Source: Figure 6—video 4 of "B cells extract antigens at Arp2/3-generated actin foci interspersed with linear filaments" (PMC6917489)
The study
The authors image F-actin where B cells contact antigen-loaded plasma membrane sheets (PMSs, made from HEK293T cells), and perturb actin polymerization to test its part in antigen uptake.

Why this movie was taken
It belongs to a set comparing mechanical activity in cells given DMSO (control), CK666 (Arp2/3 inhibitor) or SMIFH2 (formin inhibitor). This is the SMIFH2 cell: a human Ramos B cell expressing Lifeact-GFP (labels F-actin) on a PMS loaded with anti-IgM F(ab’)2 as surrogate antigen. The lipid dye DiI labels the PMS, not the cell; locally brighter DiI that appears or moves during contact is read as the sheet being deformed by the cell, and bright structures already on the sheet are not counted. TIRF microscopy. Left: DiI (grey); middle: Lifeact (grey); right: overlay, DiI magenta, Lifeact green. Clock in min:s, 00:00 to 04:52. Scale and time since SMIFH2 addition are not given.

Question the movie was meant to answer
With formins inhibited, does the cell deform the membrane sheet, what shapes do any deformations take, and how do they relate to the actin?

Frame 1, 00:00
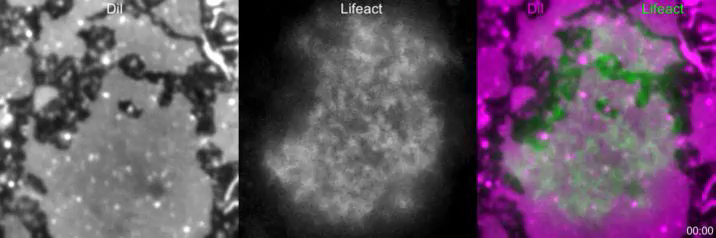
A Ramos B cell is already spread on an antigen-bearing membrane sheet, its cortex pressed close enough for TIRF to show the F-actin at the contact. Its surface IgM, the B cell receptor, binds the anti-IgM on the sheet. In B cells generally, receptor signalling then remodels actin: Arp2/3 builds branched networks, formins elongate unbranched filaments, and myosin II can contract them. Together these generate forces that can pull antigen, sometimes with membrane, off the presenting surface for uptake. SMIFH2 should remove the formin share, so the test is whether the remaining actin can still bend the sheet. SMIFH2 is also reported to inhibit some myosins, which matters if force falls.

Lifeact reports a patchy meshwork of small foci and short, interwoven strands across the whole contact, with no clear peripheral ring or actin-cleared centre. The cell therefore retains substantial F-actin, probably much of it Arp2/3-built, though one frame cannot show turnover. The contact also spans tears in the sheet, where actin stands out in the overlay largely because DiI is missing. The sheet beneath the cell is mostly even; its scattered bright puncta and the bright folds beyond the cell are already there, so they are the baseline, not evidence of pulling.

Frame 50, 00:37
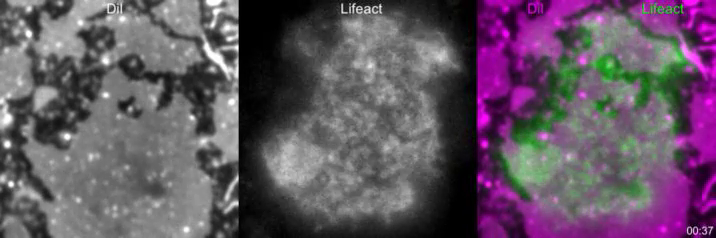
The cell keeps its contact actin turning over despite SMIFH2. Within seconds, Lifeact foci and strands dissolve and re-form across the interior. One focus brightens at about 00:18 to 00:25 and is gone by 00:31, and another has appeared nearby by 00:37. Such short lives suggest local bursts of assembly and disassembly, probably Arp2/3-driven, although filaments moving in and out of the TIRF layer could contribute.

The cell also concentrates F-actin at its margin, in a broad, dense lobe on one flank and a smaller one at the opposite upper corner. These resemble lamellar protrusions fed by branched actin.

Most of the sheet does not follow this activity, but it does respond near the spreading edge. At the lower margin new DiI spots emerge between about 00:15 and 00:37 around a punctum already there; they carry no matching actin focus, so the advancing edge may be wrinkling the membrane diffusely or pressing it into the TIRF layer. Beside the flank lobe, a slit at the sheet's edge lengthens in a step at about 00:27 to 00:33 and fills with actin. The lobe may be tugging the sheet sideways, or a weak edge may simply be parting as the cell spreads over it.

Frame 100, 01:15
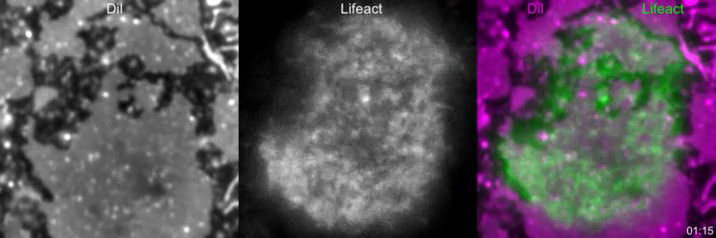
The cell redistributes its contact actin from separate lobes into a broader marginal band. Lifeact in the flank lobe spreads and blends with the lower edge, the upper-corner lobe fades, and the lower margin fills out into a smooth curve. An irregular, actin-poorer patch shifts about near the centre; by 01:15 the contrast with the margin is clearer, but this is not yet a stable cleared centre. Local assembly, probably Arp2/3-based, seems to move around the edge as the cell spreads.

Most foci remain short-lived: one at the margin flares near 01:09 and is gone by 01:15. Two last longer. One sits at the small hole in the sheet from about 00:48. Between it and the larger tear above, a second tear opens from about 00:57, so the rim is failing near this focus; actin may be pulling it, though passive tearing is possible.

The other focus, higher in the contact, grows over intact sheet from about 01:00. A faint DiI patch beneath it sharpens into a spot whose contrast rises by roughly half by 01:15, in step with the actin. This looks like a local pull or fold made where actin assembles, and it shows that the treated cell can still deform the sheet, on a small scale. Most other DiI puncta hold position.

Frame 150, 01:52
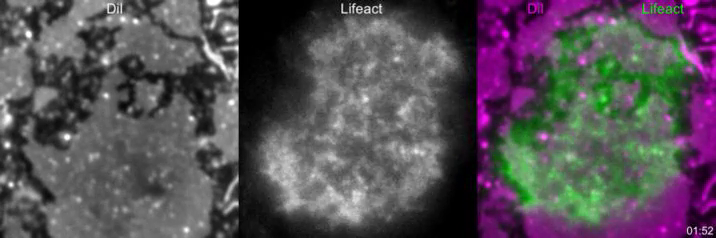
The cell gathers its contact actin into coarser clumps instead of maintaining the even marginal band. From about 01:33, Lifeact breaks into dense patches along the lower and flank margins with actin-poor gaps between them, and the smooth lower edge becomes scalloped and draws in slightly. Spreading has probably given way to local cycles of protrusion and retraction there. Patchy Arp2/3 assembly could produce this, as could myosin contraction bunching the network. The central gap is clearest around 01:33 to 01:46, then partly fills, so the cell still lacks a stable cleared centre.

The sheet now deforms at several places under this actin. The DiI spot beneath the upper focus nearly doubles from its 01:09 contrast by 01:24 and then stays. In the lower clump a new DiI spot emerges between about 01:24 and 01:33 as actin thickens around it. Under the flank lobe a punctum brightens and from about 01:36 stretches into a short tubule, about twice as long as wide by 01:52. Spots therefore form at local actin accumulations, while the tubule forms beneath a broad actin-rich protrusion, where lateral drag is a reasonable guess.

The focus at the hole has lasted about a minute, flickering but staying put. The tear above joins the hole by about 01:33, extending the torn rim around it.

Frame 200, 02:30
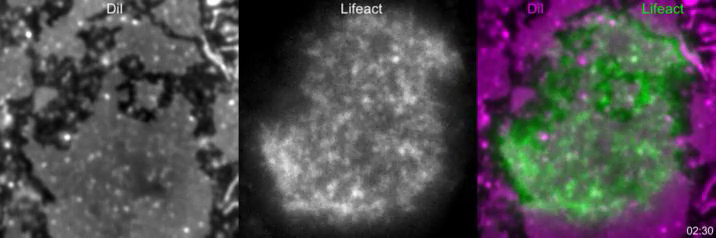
The cell breaks its coarse clumps back into a finer, more even meshwork, so they were temporary groupings of actin rather than a settled architecture. From about 02:10 Lifeact evens out across the interior and the central gap largely fills. The flank lobe remains actin-rich, sharpening along its outer edge near 02:24, and the lower margin regains a smooth band by 02:30. Continued Arp2/3-driven assembly with rapid disassembly would explain this, as would relaxation of contracted network.

The sheet's deformations outlast the clumps. Under the flank lobe the short DiI tubule swings and bends until about 02:18, then shortens; by 02:30 a brighter spot lies nearer the cell edge, probably the same structure dragged outward, though the jump leaves that uncertain. The upper actin focus and its DiI spot persist together, as does the spot in the lower cluster. A short row of foci near the opposite flank peaks around 01:58 to 02:10 and weakens without a clear DiI change.

The focus at the hole dims by about a quarter toward 02:30 but remains. Just below it the tear spreads sideways from about 01:55 and by 02:06 meets its neighbour, leaving an island of sheet almost ringed by torn membrane. Traction could cut the sheet this way, though weak membrane may also part passively.

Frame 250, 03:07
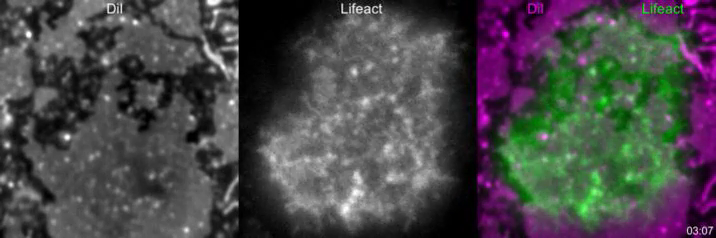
The cell is replacing its even meshwork with coarser, linked actin. The flank lobe gradually dims, and by 03:01 to 03:07 Lifeact shows strands joining foci around actin-poor gaps. Myosin could be bundling leftover filaments, or the fine network could be thinning to expose them. Near the lower margin, one focus grows from about 02:36, then lengthens into an elongated cluster that still spans the edge at 03:07, so actin accumulates there faster than it is lost. The smooth lower band meanwhile gives way to fine spikes, clearest from about 02:54. They could be filopodia-like protrusions or retraction fibres; the first would suggest that some formin or other elongation activity remains.

The sheet deforms with some of this actin. The cluster grows around a DiI spot that was already beneath it. Under the flank lobe DiI stretches into a short tubule again at about 02:36 to 02:54, then gathers into a compact, brighter spot by 03:07. Near the opposite flank a burst of actin and a DiI punctum brighten together from about 02:52, the DiI gaining about 70% by 03:07, a close pairing that favours a local pull.

Weak edges yield too: the torn ring extends inward from about 02:42, and a notch opens at the flank opposite the lobe from about 02:48.

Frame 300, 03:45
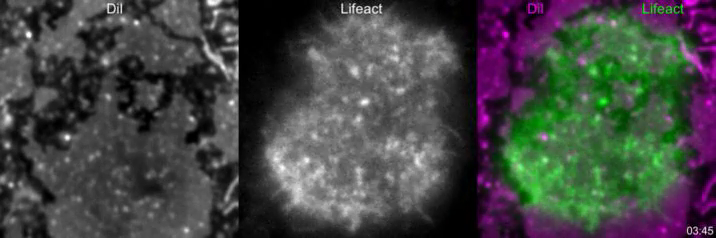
The cell thins its large actin cluster and builds new actin at the margins. The cluster's marginal end fades first, mainly from 03:19 to 03:31, leaving a short inner strand that is weak by 03:45. This ordered loss suggests that assembly stopped at the edge while disassembly continued, though lifting from the TIRF layer is possible. The linking strands also dissolve into finer foci. Meanwhile Lifeact rises in the upper corner, then along the flank lobe and opposite lower flank, consistent with shifting Arp2/3-driven assembly.

The cell also shows longer, thin, sometimes curved actin processes around its edge, clearest from 03:31. These could be filopodia extended by residual formin or another elongator, or retraction fibres; their outgrowth cannot be resolved here.

The sheet's deformations do not all relax with the actin. The DiI spot in the lower cluster stays bright while its actin fades, so it is not Lifeact light leaking into the DiI image; the membrane may be held in a fold or already pinched off. The spot under the flank lobe stays compact and bright. By contrast, the spot near the opposite flank, which rose with an actin burst, dims by 03:45 as that burst subsides. Another spot lights up abruptly at the lower margin at about 03:07 to 03:12 without a clear focus. The focus at the torn hole becomes compact and bright, while hole and notch enlarge only slightly.

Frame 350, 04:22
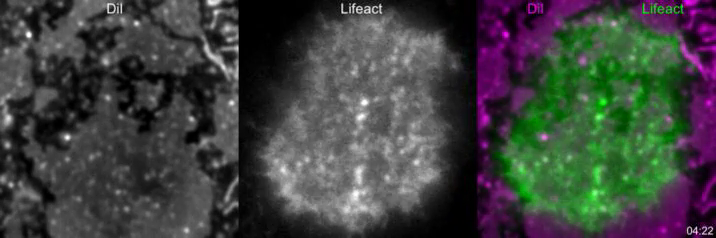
The cell rebuilds F-actin where its elongated cluster had been fading. Lifeact brightens in the surviving inner strand from 03:51, then mainly from 04:03 to 04:16 in foci toward the lower margin, nearly restoring the cluster. The site therefore persisted through a partial dip, and the DiI spot lying in it never disappeared. Retained nucleators or receptor signalling could restart Arp2/3-driven assembly there, though renewed approach to the glass would also brighten it.

Meanwhile a second cluster, near the opposite lower flank, thickens by 03:57 to 04:03, breaks into separate foci by 04:09 and largely disperses by 04:22, so neighbouring sites run on different timings. Beside it the intact sheet deforms: a faint DiI streak appears by about 03:57, condenses into a bright spot by 04:10 and moves a short way inward, away from the lower margin, nearly quadrupling in contrast by 04:22. A small actin focus lies next to it. The membrane could be drawn inward by disassembling or contracting actin, or gathered by a new focus; the images cannot separate these.

The hole focus persists, and another just below it strengthens from 04:09. The thin edge processes become less prominent by 04:22, so they were transient, but this does not distinguish filopodia from retraction fibres. The hole's lower edge and the notch stay steady, while the strip of sheet between the ring and a neighbouring tear thins.

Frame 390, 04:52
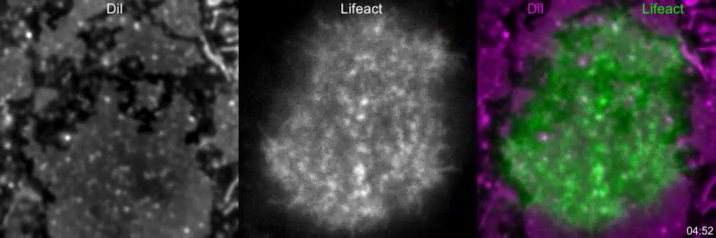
The cell again links its contact actin into a coarser network, so the shift from fine foci to joined strands recurs rather than marking a lasting transition. From about 04:37 Lifeact shows irregular strands around actin-poor gaps, especially in the lower half and along the flank opposite the lobe, while a row of small foci near the lobe disperses. Myosin-driven bundling or uneven Arp2/3-driven assembly could produce this.

The rebuilt cluster persists but reorganizes: its inner strand reaches farther inward by 04:37 to 04:42, then condenses into a compact body by 04:46 to 04:52. The hole focus and the one below it weaken slightly without disappearing. A few thin edge processes remain, still of uncertain origin.

The DiI spots made earlier, in the lower cluster, under the flank lobe, under the upper focus and near the second cluster, hold their places, and the condensing cluster adds no tubule. The strip between the torn ring and the tear beside it gives way by 04:52, so the island of sheet is further isolated. Over the whole movie, this SMIFH2-treated cell still deforms intact sheet at scattered sites, mainly as spots with a brief short tubule, and several arise where actin accumulates. Whether formin loss changes their number or shape needs many control cells, given SMIFH2's possible effects on myosin.

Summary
Antigen binding to surface IgM can drive a B cell to build contact actin: Arp2/3 makes branched networks, formins elongate unbranched filaments, and myosin II can contract them, generating forces that pull on antigen-bearing membrane. Here SMIFH2 should reduce formin activity, yet the Ramos cell keeps a dense, dynamic Lifeact meshwork throughout, probably largely Arp2/3-built. Marginal lobes at 00:37 spread into a broader band by 01:15, which breaks into coarse clumps by 01:52. A finer mesh returns by 02:30, and coarser linked strands appear at 03:07 and again at 04:52. Many foci last seconds, but one at a hole in the sheet persists from about 00:48 to the end, dipping near 02:30, and another persists over intact sheet from about 01:00. A lower cluster grows from 02:36, fades by 03:45 and rebuilds by 04:22. Thin edge processes are most prominent around 03:12 to 03:36. No stable cleared centre forms. The sheet forms new DiI spots and one short tubule under the cell, and tears at weak places: a slit by 00:37, a ring of tears around an island of sheet by 02:06, and a notch from 02:48.

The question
Yes, the treated cell still deforms intact sheet, on a small scale. Most deformations are spots: at the lower margin by 00:37, under the upper actin focus from about 01:00, in the lower cluster by 01:33, near the opposite flank at 02:52 to 03:07, and beside the second cluster from 03:57. One punctum under the flank lobe stretches into a short tubule at 01:36 to 02:18, and DiI there stretches again at 02:36 to 02:54 before condensing. Rapidly brightening DiI sites are about ten times denser under this cell than on the sheet beyond it, while typical older puncta keep steady contrast as the flat sheet dims. The relation to actin is partial. The upper and opposite-flank spots rise with foci, and the cluster spot forms as actin thickens; but it survives when that actin fades, and lower-margin spots have no clear focus. The persistent hole focus goes with tearing more than a new spot. The companion DMSO and CK666 cells show more DiI change, with conspicuous ridges and tubules in the CK666 cell, but one cell each, differing sheets and a stage shift in the DMSO movie prevent a verdict on formins. SMIFH2 also inhibits several myosins [PMC8121067].

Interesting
1. The cell's DiI spots can appear with an actin focus and then outlast the actin. Actin may start the deformation, after which the membrane stays folded or is pinched off. The persistence is clear (high confidence); the cause is a guess. Imaging antigen and a membrane-scission marker with Lifeact would show which.

2. The sheet tears progressively under the cell, while gaps in the sheet beyond it do not enlarge over the same time. A cell-driven origin is therefore likely, though local weakness could still set where tears open. Comparing sheets lacking anti-IgM, with traction measurements and myosin inhibition, would separate traction from spontaneous tearing.

3. Thin, curved actin processes recur at the margin despite SMIFH2. They could be filopodia sustained by incomplete inhibition or by Ena/VASP, or retraction fibres. Their presence is fairly certain, their identity is not. Faster imaging with a membrane marker would show whether tips extend; formin knockdown and Ena/VASP inhibition would test the elongator.

